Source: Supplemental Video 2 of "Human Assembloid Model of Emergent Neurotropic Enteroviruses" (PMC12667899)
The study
The authors join human stem cell-derived spinal cord/hindbrain organoids (hSpO) to 3D cultures of human skeletal muscle (hSkM), forming assembloids in which motor neurons can drive muscle. They expose these to one of three enteroviruses (poliovirus, EV-D68 or EV-A71) and study the effects on the cells and on muscle activity.

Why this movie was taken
It is the poliovirus (PV) example in a set that also has uninfected, EV-D68 and EV-A71 assembloids. It is bright-field (grey), with no fluorescent marker. Three panels side by side, labelled Day 0 (baseline, before virus), Day 2 and Day 8. PV (10^4 PFU) was placed on the hSpO region after the baseline recording. According to the methods, the same fields were imaged on each day, at 37°C with a 10x objective, for 2 min at 14.7 frames/s; the activity is spontaneous, not stimulated. The printed clock runs from 0 to 120.156 s in each panel. The scale bar length is not stated for the movie.

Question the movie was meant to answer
What spontaneous muscle movement is there in the field on each of the three days, and does it differ between them?

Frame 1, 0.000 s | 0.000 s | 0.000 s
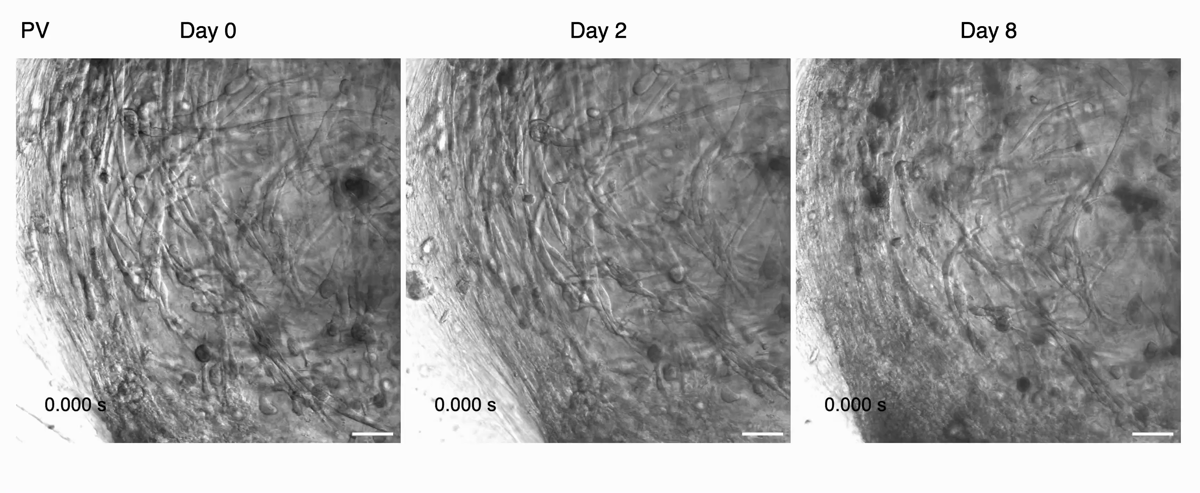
The tissue is the muscle side of a neuromuscular assembloid: human myotubes packed in parallel along the curved margin and crossing more loosely deeper in. In such assembloids, motor neurons in the joined hSpO send axons into the muscle and release acetylcholine. This depolarises the myotubes, calcium leaves their internal stores, and actin and myosin shorten them. The axons and synapses cannot be identified here without labels, and cultured myotubes can also twitch without nerve input, so movement alone will not prove neural drive.

Poliovirus enters human cells through CD155 and is known to destroy motor neurons. If it does so here, the muscle should lose its spontaneous drive; direct infection of muscle could also weaken it. The three recordings compare the tissue before virus with days 2 and 8 after it.

A single frame shows structure, not activity. On Day 0 the myotubes are long and sharply outlined, and on Day 2 that architecture is largely kept. On Day 8 many elongated myotubes remain, but the margin looks more granular, with fewer distinct fibres and more dark, rounded clumps. That could be degeneration and debris, from virus or from ageing in culture, although a different focal plane could also contribute. Whether any panel contracts must come from later frames.

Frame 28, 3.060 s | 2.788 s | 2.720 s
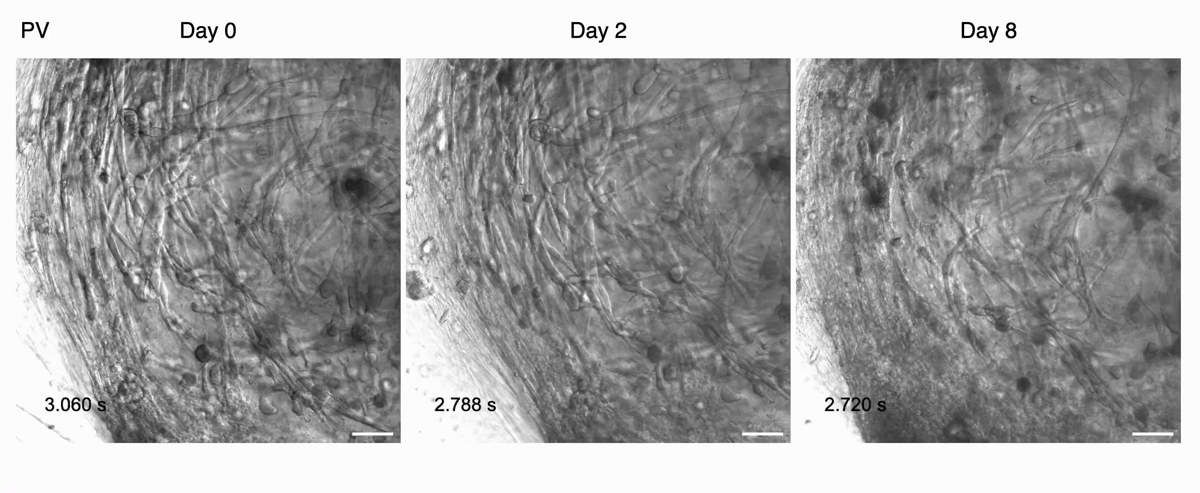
A group of deeper, forked myotubes in the Day 2 muscle contracts twice in these first 3 seconds, near 1.7 and 2.5 s. Each time the fibres draw along their own length, the bright gap at their junction changes shape, and the group then returns to rest. Each pull lasts about 0.6 to 0.8 s, longer than a single fast twitch usually needs, so each probably reflects a few action potentials close together, with calcium released repeatedly before the sarcoplasmic reticulum has cleared it. These myotubes are therefore excitable and contractile two days after poliovirus.

The Day 0 marginal fibres begin to shift only toward 3 s. The Day 8 muscle shows no movement, but that picture is refreshed so little at the start of the file that stillness there cannot yet be read as paralysis.

Motor neuron firing could have triggered the Day 2 pulls, and so could spontaneous depolarisation of the myotubes; nothing in bright-field separates the two.

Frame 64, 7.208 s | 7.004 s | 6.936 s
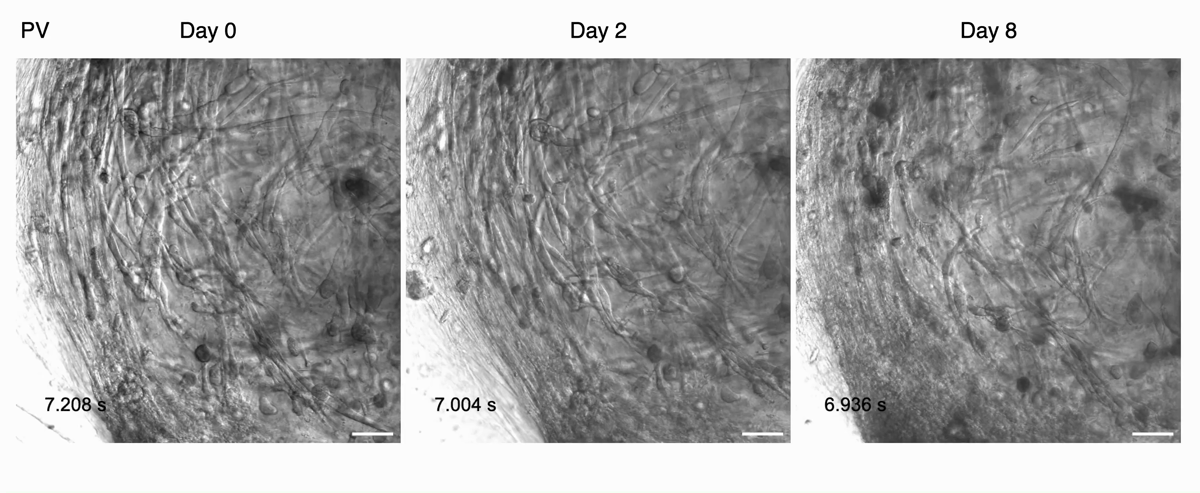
The marginal myotubes are now twitching on both Day 0 and Day 2. On Day 0 the parallel fibres tug along the margin near 4.3, 5.9 and 6.9 s; on Day 2 they do so near 3.8 s and again at about 7 s. The fibres move together over a long stretch of margin and spring back within about half a second, as expected when neighbours are mechanically joined and calcium is quickly pumped away after each release. Before virus, then, this muscle is spontaneously active.

The deeper forked myotubes on Day 2, which contracted twice in the first 3 seconds, stay nearly still while the margin moves. The two groups are therefore activated separately, perhaps by different motor axons or by their own membrane activity.

The Day 8 margin and deeper fibres show no comparable movement. That is a first contrast with the earlier days, though a few seconds is too short to tell a pause from lost drive or lost contractility.

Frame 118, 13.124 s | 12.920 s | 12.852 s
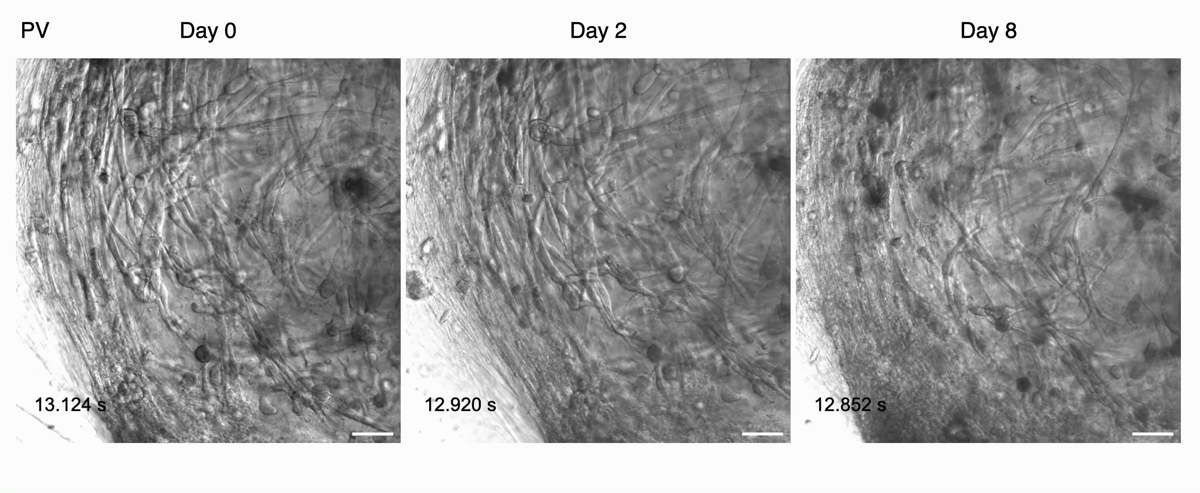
The forked myotubes deeper in the Day 0 muscle relax at about 10.1 s. They slide most of the way to a new position within about 0.2 s and settle over the next second. Until then they had been held partly shortened with only small flickers, so they were probably being activated too rapidly to relax between twitches; the slide is what cross-bridge release and calcium reuptake would produce when that activation stops. The Day 0 margin carries on independently, twitching near 7.3, 9.9 and 11.7 s.

On Day 2 the forked fibres contract three times, near 11.5, 12.2 and 12.8 s, after about 8 s of quiet. This clustering suggests a short burst of drive, from motor neurons or from the myotubes themselves. The Day 2 margin twitches on its own schedule.

On Day 8 the margin is still. One deeper strand gives very small tugs near 8.4 and 11.2 s, so at least some muscle there still contracts.

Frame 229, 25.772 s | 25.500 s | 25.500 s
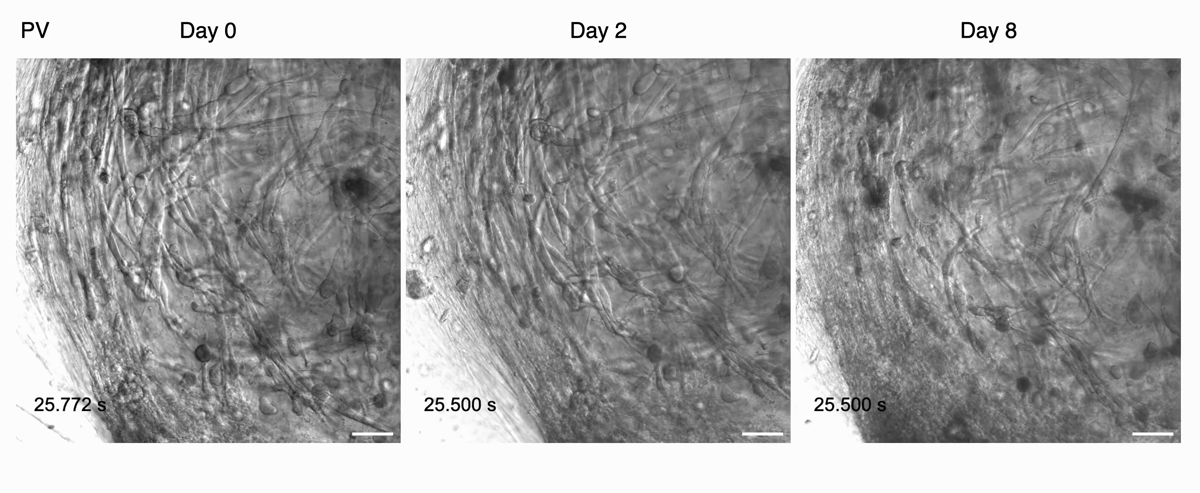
The Day 0 forked myotubes rest until about 22.6 s, then abruptly begin rhythmic twitching at about two contractions per second. During the rest they hold their relaxed position for about 12 s while marginal fibres nearby still twitch, so the pause belongs to this group and not to the whole tissue. A sudden switch from silence to regular beating suggests a pacemaking source, either a motor neuron that starts firing or a myotube membrane that starts to oscillate. A separate deeper strand also gives isolated twitches near 21.0 and 23.7 s.

The Day 2 forked fibres contract repeatedly. The strongest pull, near 16.7 s, lasts about 0.9 s and drags the fan of fibres and neighbouring tissue; further twitches follow from 17.8 to 23.7 s. The Day 2 margin twitches about ten times and makes a large, slower contraction peaking near 25.3 s.

On Day 8 only the deep strand tugs, weakly, near 13.4, 15.7, 23.2 and 25.3 s. Against two active earlier recordings, the stillness around it is now informative.

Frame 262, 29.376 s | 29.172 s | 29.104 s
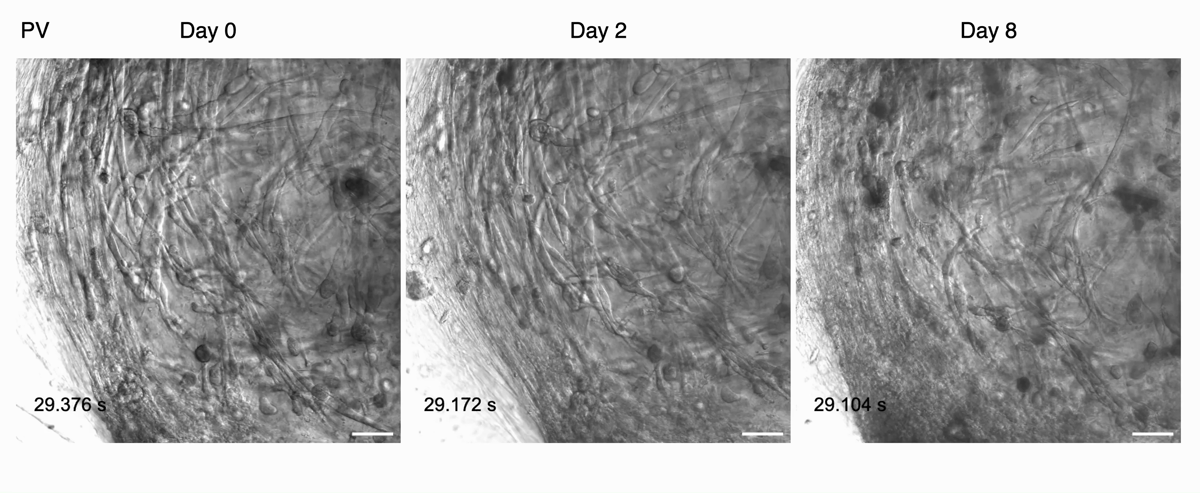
The Day 2 forked myotubes twitch twice in quick succession, near 26.8 and 27.3 s. The crossing fibres shift, the bright gap at their junction narrows, and the arrangement is back after each, with each twitch lasting about 0.45 s. That is plausible for calcium release, shortening and reuptake, with stretched neighbours helping to restore length. The marginal fibres twitch at different moments, near 25.9 and 27.9 s, which again indicates separately activated groups.

The Day 0 forked myotubes keep beating at about two per second, the deeper strand there twitches once near 26.2 s, and the margin tugs near 28.6 s. The uninfected muscle is thus active in several groups at once, and two days after poliovirus the muscle still is too.

On Day 8 the same weak strand tugs near 28.8 s while everything else stays still. Surviving motor input or spontaneous depolarisation could drive the active groups; motion alone cannot say which.

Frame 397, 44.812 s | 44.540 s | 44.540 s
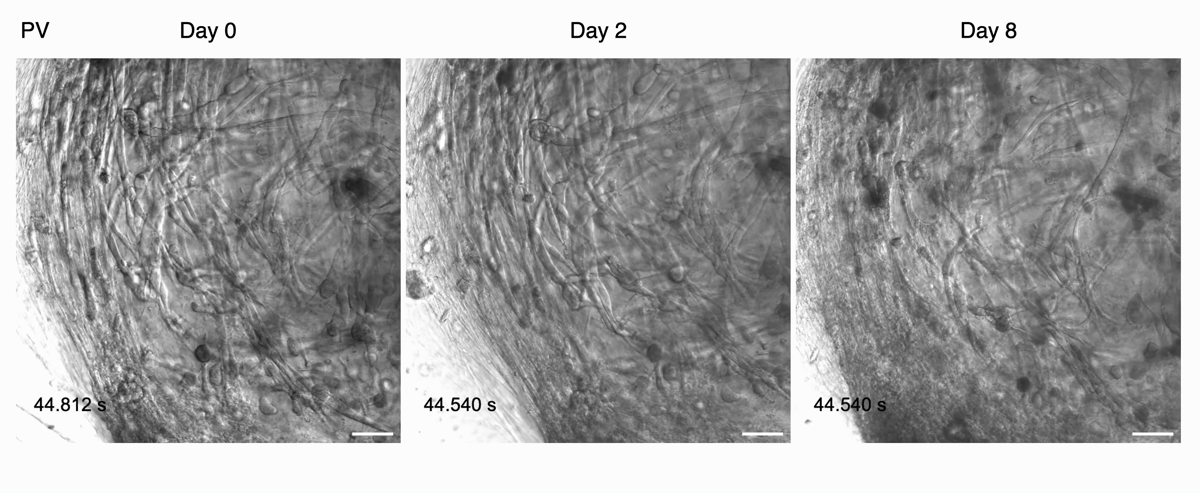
The Day 0 forked myotubes keep up their rhythm of about two contractions per second through this whole stretch. Their fibres draw toward the shortened position and partly back each time without fully reaching the rest length seen earlier, so the next activation probably arrives before calcium is cleared. The Day 0 margin adds slower, irregular tugs, for example near 31.5, 35.2 and 40.0 s, and the deeper strand twitches once near 38.9 s.

The Day 2 forked fibres contract near 31.3, 35.4, 37.3 and 39.5 s, spaced by several seconds of rest in which they return fully to length. Their drive is therefore sparser and less regular than that of the Day 0 fork, but each contraction is larger. The Day 2 margin twitches more often, and at about 44 s the fork and the lower margin begin to pull together.

The Day 8 margin stays still, with only the deep strand tugging weakly about six times. The contrast between Day 8 and both earlier days now rests on many contractions.

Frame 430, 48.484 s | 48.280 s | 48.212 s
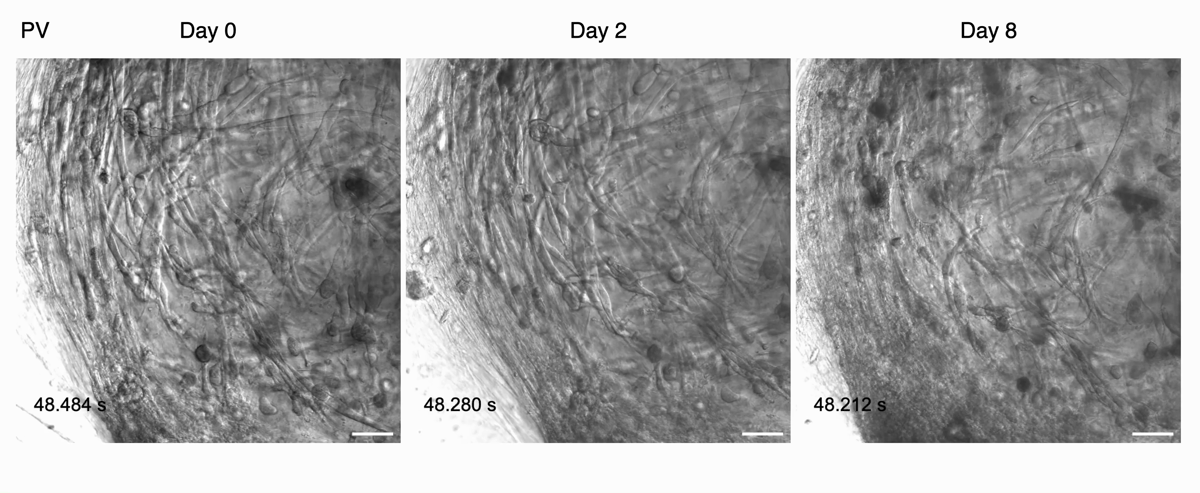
The Day 2 forked fibres and a bundle at the lower margin finish a joint contraction that peaks near 44.6 to 44.8 s and lasts about a second. The two groups usually move at different times, so this shared pull suggests that one input reached both or that one group's activity spread to the other. A second through 2 days of infection this muscle can hold force for longer than a single twitch, as closely spaced activations would produce. The forked fibres contract again near 47.7 s.

The Day 0 margin gives two strong tugs near 46.4 and 47.0 s, while the forked fibres there continue to beat at about two per second.

The Day 8 muscle remains still apart from weak tugs of the deep strand near 45.2 and 46.8 s. Brief activity in that one strand shows that contraction is still possible somewhere in the field, so the stillness of the rest could reflect lost motor neuron drive, damaged myotubes or both.

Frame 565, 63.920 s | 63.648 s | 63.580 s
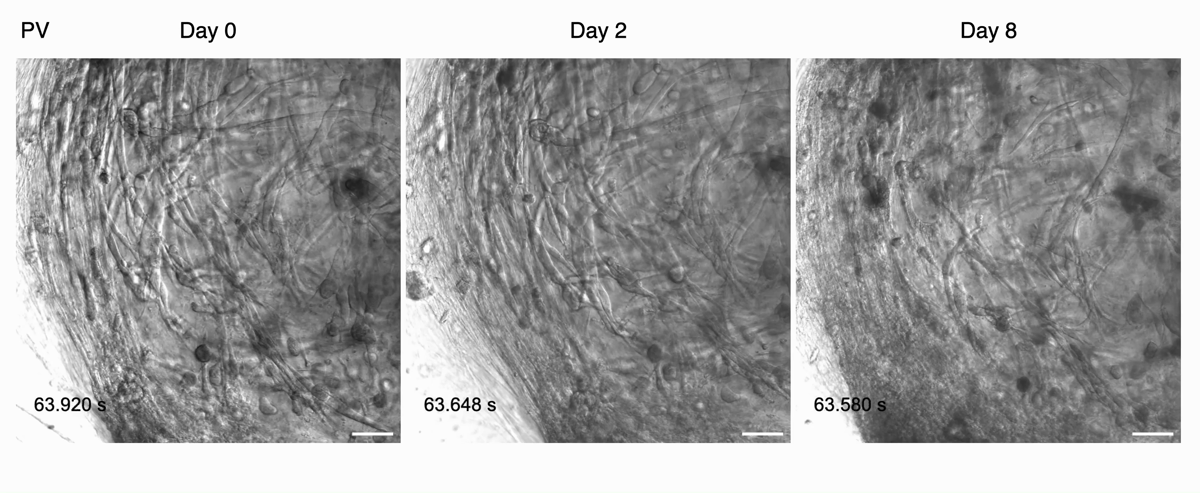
The Day 2 forked myotubes go through a quieter spell and then become active again. Between about 49 and 57 s they make only weak movements, then contract near 57.0, 58.2, 59.1 and 62.5 s. Lulls followed by clusters fit bursting drive, whether motor neurons fire in episodes or the myotubes pass through more and less excitable phases. The margin does not share the same timing, twitching strongly near 57.3 s and more weakly around it.

The Day 0 forked myotubes keep their rhythm, although by about 60 s each excursion is becoming smaller because the fibres relax less between beats. Partial fusion of successive twitches or early fatigue would both do this. The Day 0 margin tugs about ten times, strongly near 52.0, 59.1 and 63.5 s.

On Day 8 the deep strand tugs weakly about five times, most clearly near 50.4 and 52.9 s, and nothing else moves. Just past halfway, spontaneous movement is strong on Days 0 and 2 and almost absent on Day 8.

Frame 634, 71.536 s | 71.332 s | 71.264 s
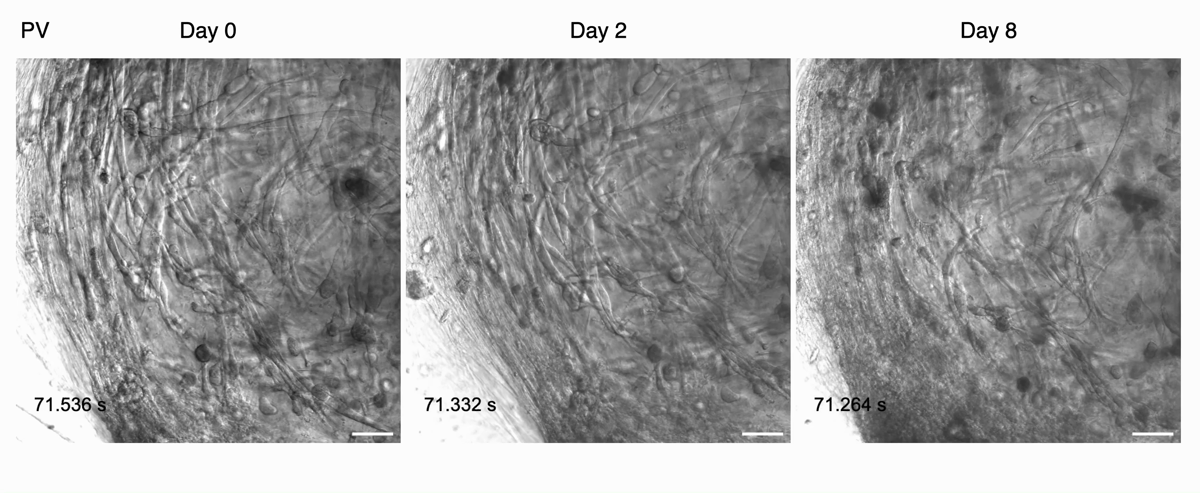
The Day 2 margin now leads, with a run of strong contractions near 65.4, 69.0, 69.4, 69.9 and 71 s. Three of these fall within about a second, as a short train of activations would produce. The forked fibres contract near 63.9, 64.3, 65.9 and 70.6 s, mostly out of step with the margin, which supports separate activation of the two groups.

The Day 0 forked myotubes still beat, but with smaller excursions than when the rhythm began. The deeper strand twitches once near 67.9 s after almost half a minute of silence, and the margin tugs near 64.4, 65.5, 67.2 and 70.8 s. The uninfected muscle therefore contains at least three groups with different rhythms: near-continuous, irregular and rare. One driver shared by the whole muscle would not produce that.

The Day 8 muscle is still except for weak tugs of its deep strand near 64.5, 66.9 and 69.4 s.

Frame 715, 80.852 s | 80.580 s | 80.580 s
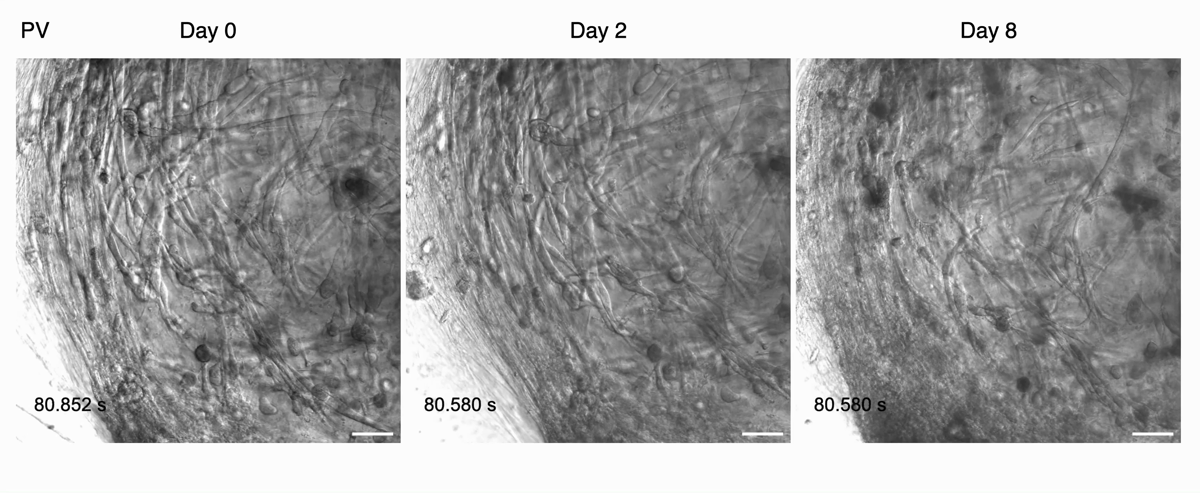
The Day 2 forked myotubes contract in a short burst near 72.8, 73.5 and 74.0 s, rest for several seconds, and contract again at 80.6 s, narrowing the bright gap at their junction each time. The twitches in the burst are about 0.6 s apart, so the fibres largely relax between them. A marginal contraction near 75.1 s leaves the fork unmoved, and a lower marginal bundle holds a pull of about a second near 79.9 s, so different fibre groups take turns.

Muscle two days after poliovirus therefore remains excitable and repeatedly contractile. Surviving motor neurons could drive it, and so could the myotubes' own depolarisation.

The Day 0 forked fibres go on beating at about half their early excursion, which suggests incomplete relaxation or fatigue, and the margin tugs near 72.8, 75.6 and 78.6 s. On Day 8 only the deep strand moves, weakly, near 71.6, 77.1 and 79.2 s. The loss of movement lies between Day 2 and Day 8, not between Day 0 and Day 2.

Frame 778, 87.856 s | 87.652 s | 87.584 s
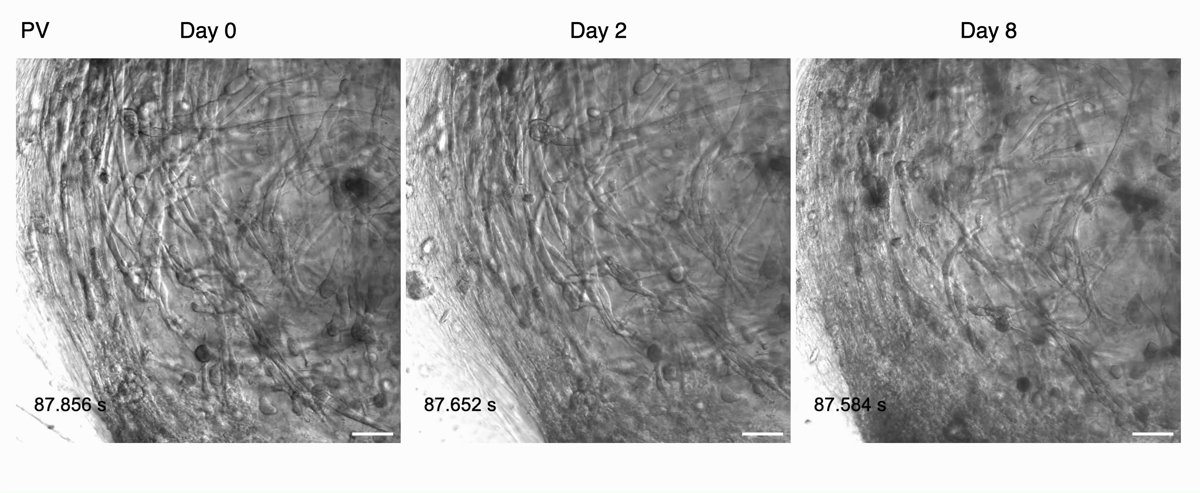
The Day 2 forked myotubes relax from the 80.6 s twitch within about half a second and contract again near 81.9, 85.3 and 87.5 s, so they alternate between full rest and brief shortening. Each return to the same arrangement shows that calcium reuptake and the elastic recoil of neighbours still work in this infected tissue. The margin twitches near 84.8 and 85.7 s.

The Day 0 marginal fibres tug about once a second between 83 and 86 s, a steadier pace than before, while the forked fibres keep up their small, fast beating. The change of pace in one group without the other again argues against a single driver.

On Day 8 the deep strand tugs near 81.9, 83.7, 85.5 and 87.3 s, now spaced by about 1.8 s and among its clearest. That regularity could come from a surviving motor neuron or from a myotube pacing itself. The margin and other fibres around it do not respond.

